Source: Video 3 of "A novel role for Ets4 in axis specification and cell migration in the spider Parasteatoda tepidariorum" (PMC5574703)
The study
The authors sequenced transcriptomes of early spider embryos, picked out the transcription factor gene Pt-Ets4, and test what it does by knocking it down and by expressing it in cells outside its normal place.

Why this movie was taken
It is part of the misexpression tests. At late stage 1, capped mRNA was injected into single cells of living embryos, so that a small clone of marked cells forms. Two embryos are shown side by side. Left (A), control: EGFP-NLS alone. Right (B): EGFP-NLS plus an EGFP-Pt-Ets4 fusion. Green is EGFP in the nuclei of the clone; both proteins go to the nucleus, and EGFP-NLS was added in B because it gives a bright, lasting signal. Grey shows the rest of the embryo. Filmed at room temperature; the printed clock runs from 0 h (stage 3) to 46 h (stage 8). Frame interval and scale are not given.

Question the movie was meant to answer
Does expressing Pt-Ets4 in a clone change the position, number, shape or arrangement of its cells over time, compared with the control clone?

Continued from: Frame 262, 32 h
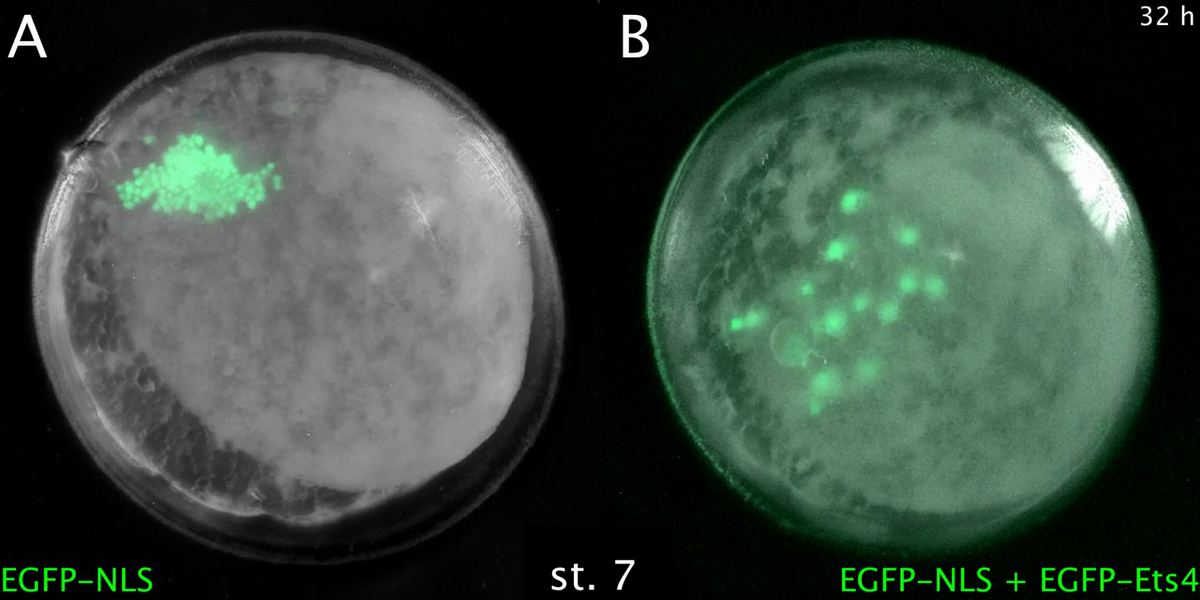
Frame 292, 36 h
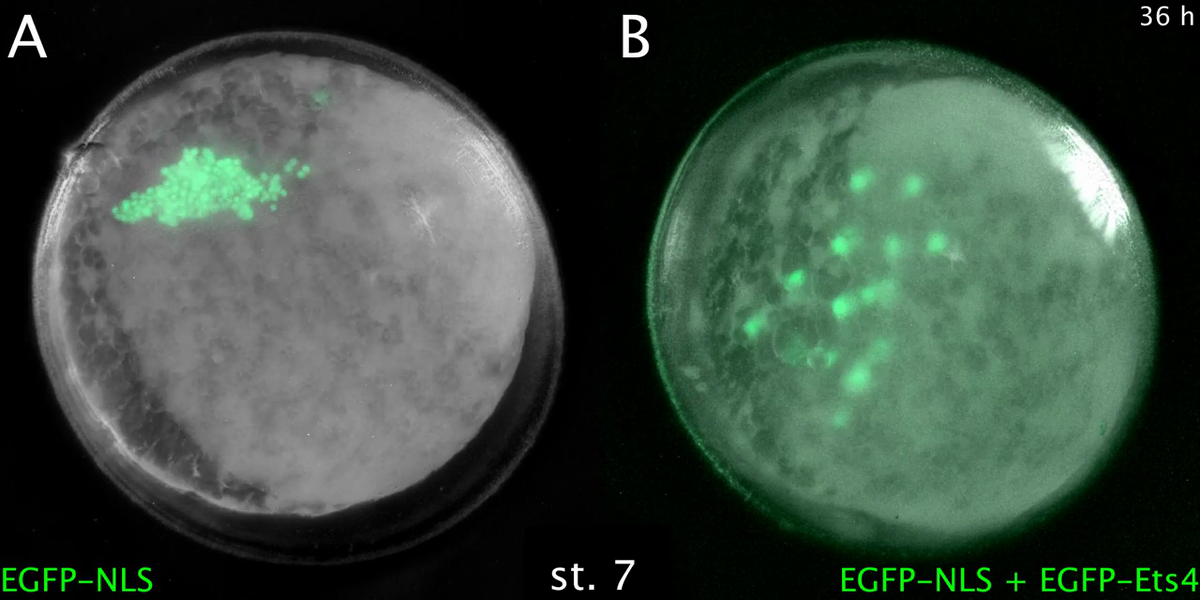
The opening dorsal field keeps reshaping both embryos. In the Ets4 embryo, a sharper edge now divides the forming germ band from mottled tissue with larger cell outlines. The control clone narrows and lengthens further, tapering toward the rim. A few nuclei at its opposite tip string out individually, probably as epithelial neighbours exchange places. A separate faint EGFP spot brightens in the control's mottled region from about 34 h; its origin is unclear.

Ets4 cells remain dispersed at roughly a dozen visible spots. Those deepest in the disc shift furthest toward the presumed dorsal side, while cells nearer the rim lag, leaving loose rows. This graded displacement supports carriage by deforming tissue. Yet one small spot parts from a larger one around 34 h and moves rimward, against the drift, so some cells probably still migrate actively. That spot could be a newly divided daughter or a cell previously hidden by overlap. A rimward spot blurs near 34 h and then sharpens, which fits mitosis or a change in depth.

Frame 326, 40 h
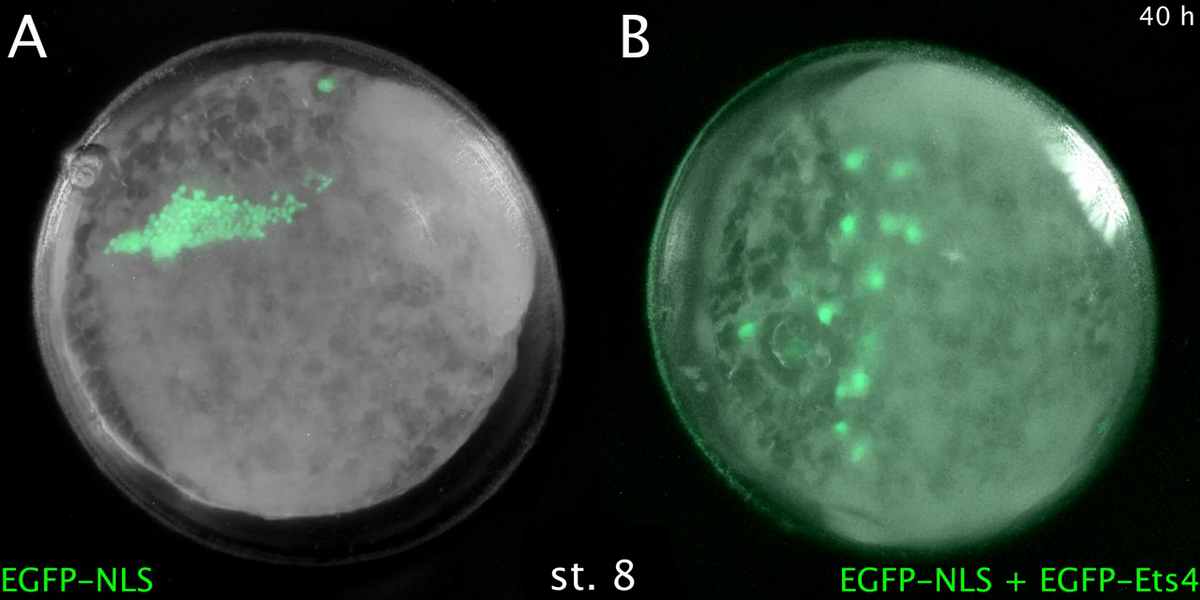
The embryos reach stage 8 as the dorsal field opens further and the germ band lengthens. The mottled, large-celled zone beside each clone widens. The control clone shifts away from this zone and thins into a longer streak, while a few nuclei at its inner tip separate by a visible gap. This fits convergent extension, with neighbours exchanging places in one sheet. The separate EGFP spot stays in the mottled zone, now brighter and more compact.

The Ets4 cells go from loose rows to a narrower, longer column near the border of the band. The deepest shift toward the dorsal field while the ends move apart, so much of this is probably the same tissue deformation. The small cell that had moved rimward instead travels steadily along the column, overtaking a larger neighbour, which strengthens the case for remaining active migration. One dorsal-side spot blurs and nearly vanishes between 39 and 40 h: division, sinking or cell loss could explain it. The clone shows no sign of reassembling.

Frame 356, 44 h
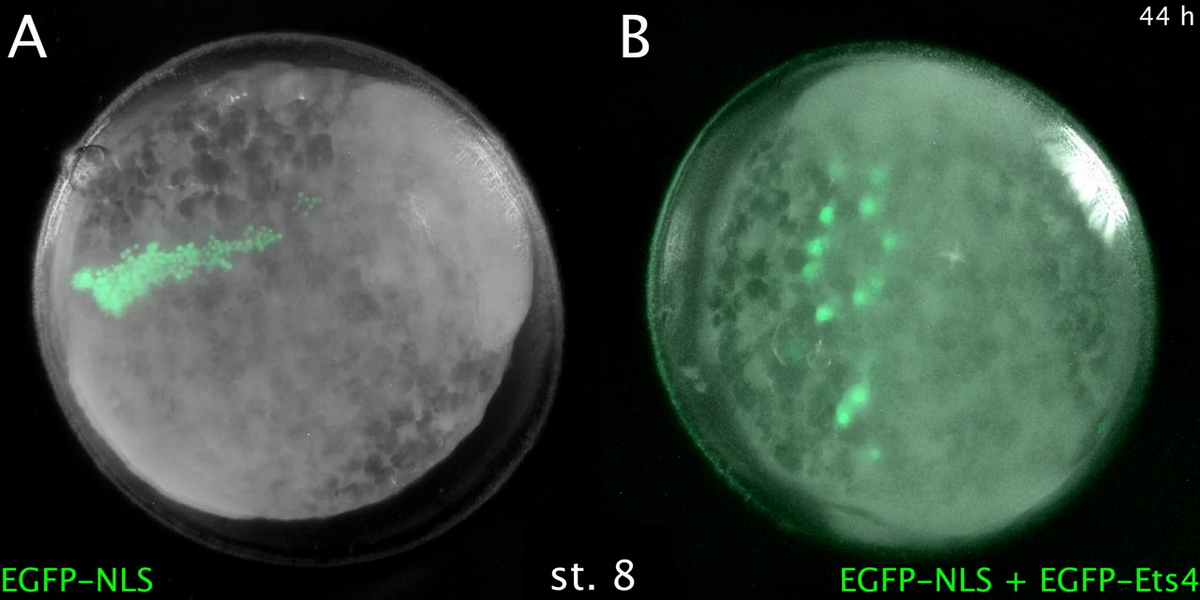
The stage 8 germ band continues to narrow and lengthen, and the control clone reports this as it thins along its axis. Its nuclei crowd toward the rim while the detached inner group falls further behind. This fits continued convergent extension in one sheet. The neighbouring large-celled, presumably extraembryonic zone widens as the band withdraws, and a second such zone spreads on the opposite flank.

Ets4 cells stay mostly scattered, in two loose rows, but still change neighbours. Near the place where one cell had blurred by 40 h, a sharp spot lies by 41 h at the tip of a faint, elongated cell body, and two spots are present there by 42 h. The earlier cell may have divided or changed depth, or a neighbour may have moved in. Farther along, the small cell that had been travelling down the column closes up again with the larger spot and a second small cell by 41-42 h, and the three form a tight bright cluster by 43 h, so local regrouping does occur. Such opposing movements suggest that some motility remains on top of tissue drift.

Isolated EGFP spots within the mottled zone vanish in both embryos, at about 41 h in the Ets4 embryo and 42-43 h in the control, so that loss, whether from sinking, death or fading, is probably not Ets4-specific.

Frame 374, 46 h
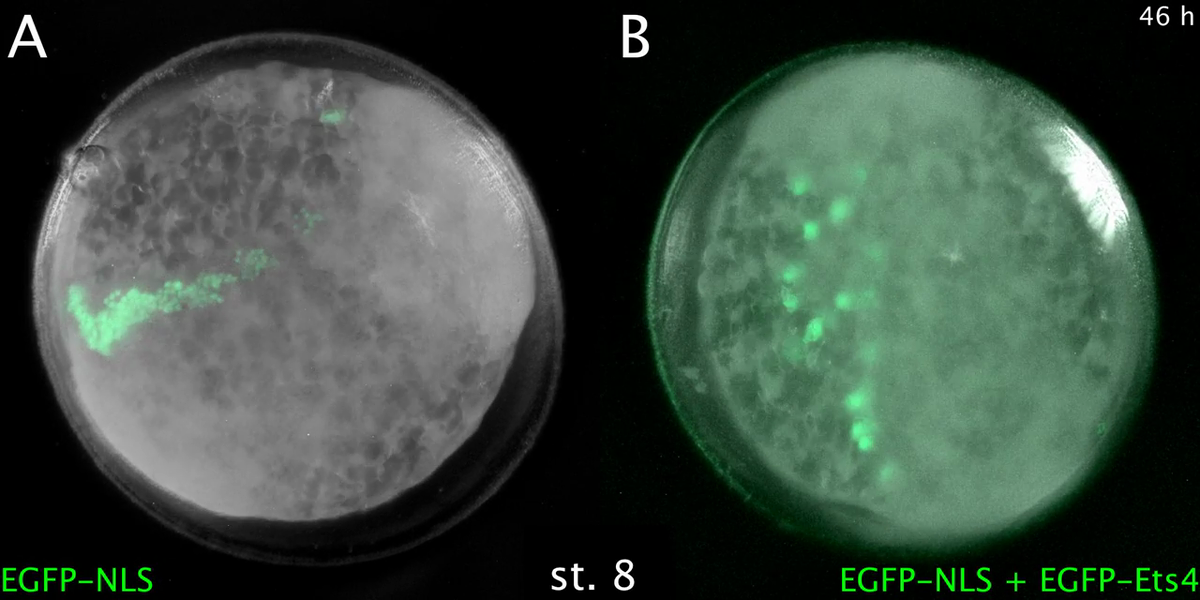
The opening dorsal field pulls the two clones' fates further apart. As large extraembryonic-like cells spread, the control clone retreats with the germ band, its rim end bending into a hook and its inner tip starting to pinch into a separate group. This still fits stretching and neighbour exchange within one epithelium. By 46 h an EGFP patch appears at the far side of the control's mottled zone, close to where a spot had vanished at 42-43 h. It may be the same cell returning to view, so that earlier disappearance need not have been death.

Many Ets4 cells do not stay with the band. Its edge sharpens behind them, and most of the upper group now lies over the mottled zone, shifting into it individually. These cells are probably uncoupled from the retreating epithelium, either beneath it or by migrating. The tight cluster noted at 44 h opens into a short string, so that regrouping was temporary.

Overall, the Ets4 clone clustered, then dispersed as few, large spots, whereas the control stayed largely cohesive. This supports Ets4 inducing migratory behaviour. The study's companion movies agree: their control clones stretch into streaks, while their Ets4 clones sink from the surface and scatter. Internalisation and reduced division in this embryo still need sections and counts.

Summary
A continuous blastoderm condenses into a germ disc over the yolk between 0 and 5 h, by cell-shape change in this species (PMC4982120). A central thickening forms in each disc. In the control its leading part, the cumulus, sets off at about 11-13 h, is separate by 14 h and nears the rim by about 20 h. The Ets4 embryo's cumulus follows a little later, separate by about 16 h and bright at the rim by 22 h. From other work, cumulus BMP signalling sets the dorsal side, where the disc opens and becomes a germ band. Mottled, large-celled zones spread from about 25 h. Those at the cumulus side fit this opening; a crescent on the control's opposite rim is probably other extraembryonic tissue.

The control clone divides and stays largely one patch. It contracts with the disc until 3 h, narrows by 25 h, elongates from 29 to 36 h, and forms a thin streak with detached inner groups by 46 h, as expected from neighbour exchange in a stretching epithelium.

Ets4 cells contract much like the control at first, but keep gathering into a compact mass by 5 h, hold it until about 15 h, then send out lobes and scatter as individuals by 25 h. Later tissue deformation carries many of them, but some move against the drift.

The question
The movie answers partly. Arrangement and position clearly differ: by 5 h the Ets4 clone spans a little over 40% of its starting area against about 60% in the control, where nuclei stay mostly separate, and Ets4 cells are dispersed at 25, 36 and 46 h while the control stays largely coherent. Number also differs: roughly a dozen Ets4 spots remain visible, close to the starting fourteen, whereas control nuclei multiply and become smaller. Overlap, EGFP loss and unequal starting clones prevent firm counts. Cell shape is not answered here, because the reporter marks nuclei. In the study's membrane-marked companion movie, Ets4 cells constrict apically and leave the surface within hours while control cells stay, so internalisation is likely here too, though this view does not show depth. This movie has one embryo per condition, but a second companion movie with four embryos each shows control clones forming streaks and Ets4 clones dimming or dispersing, which supports Ets4 as the cause.

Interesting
1. Ets4 cells wait about ten hours between clustering and dispersal, and disperse soon after the embryo's own cumulus sets off. Other work finds no migratory cells before stage 5 (PMC4982120), so dispersal may need a stage-dependent signal; falling Ets4 releasing adhesion is an alternative. The delay is clear; its cause is a guess. Test by inducing Ets4 at different stages, measuring its protein and imaging membranes and cadherin.

2. Ets4 nuclei stay few and large, so Ets4 may slow division as cells become migratory. I am moderately confident, since one early division is likely, blur enlarges deep nuclei, and death or dilution could also remove cells. Test with nuclear tracking, phospho-histone H3, EdU and death markers.

3. By 46 h many Ets4 cells lie over the large-celled zone while the germ band withdraws. In a tarantula, cumulus cells also lose contact and spread over the dorsal field (PMC7128004), so Ets4 cells may be following a cumulus-like course, or may have taken an extraembryonic or mesenchymal fate. Their position is fairly clear, but uncoupling and fate are uncertain. Test with optical sections, a membrane marker and fate-marker staining, using control clones placed at the same site.

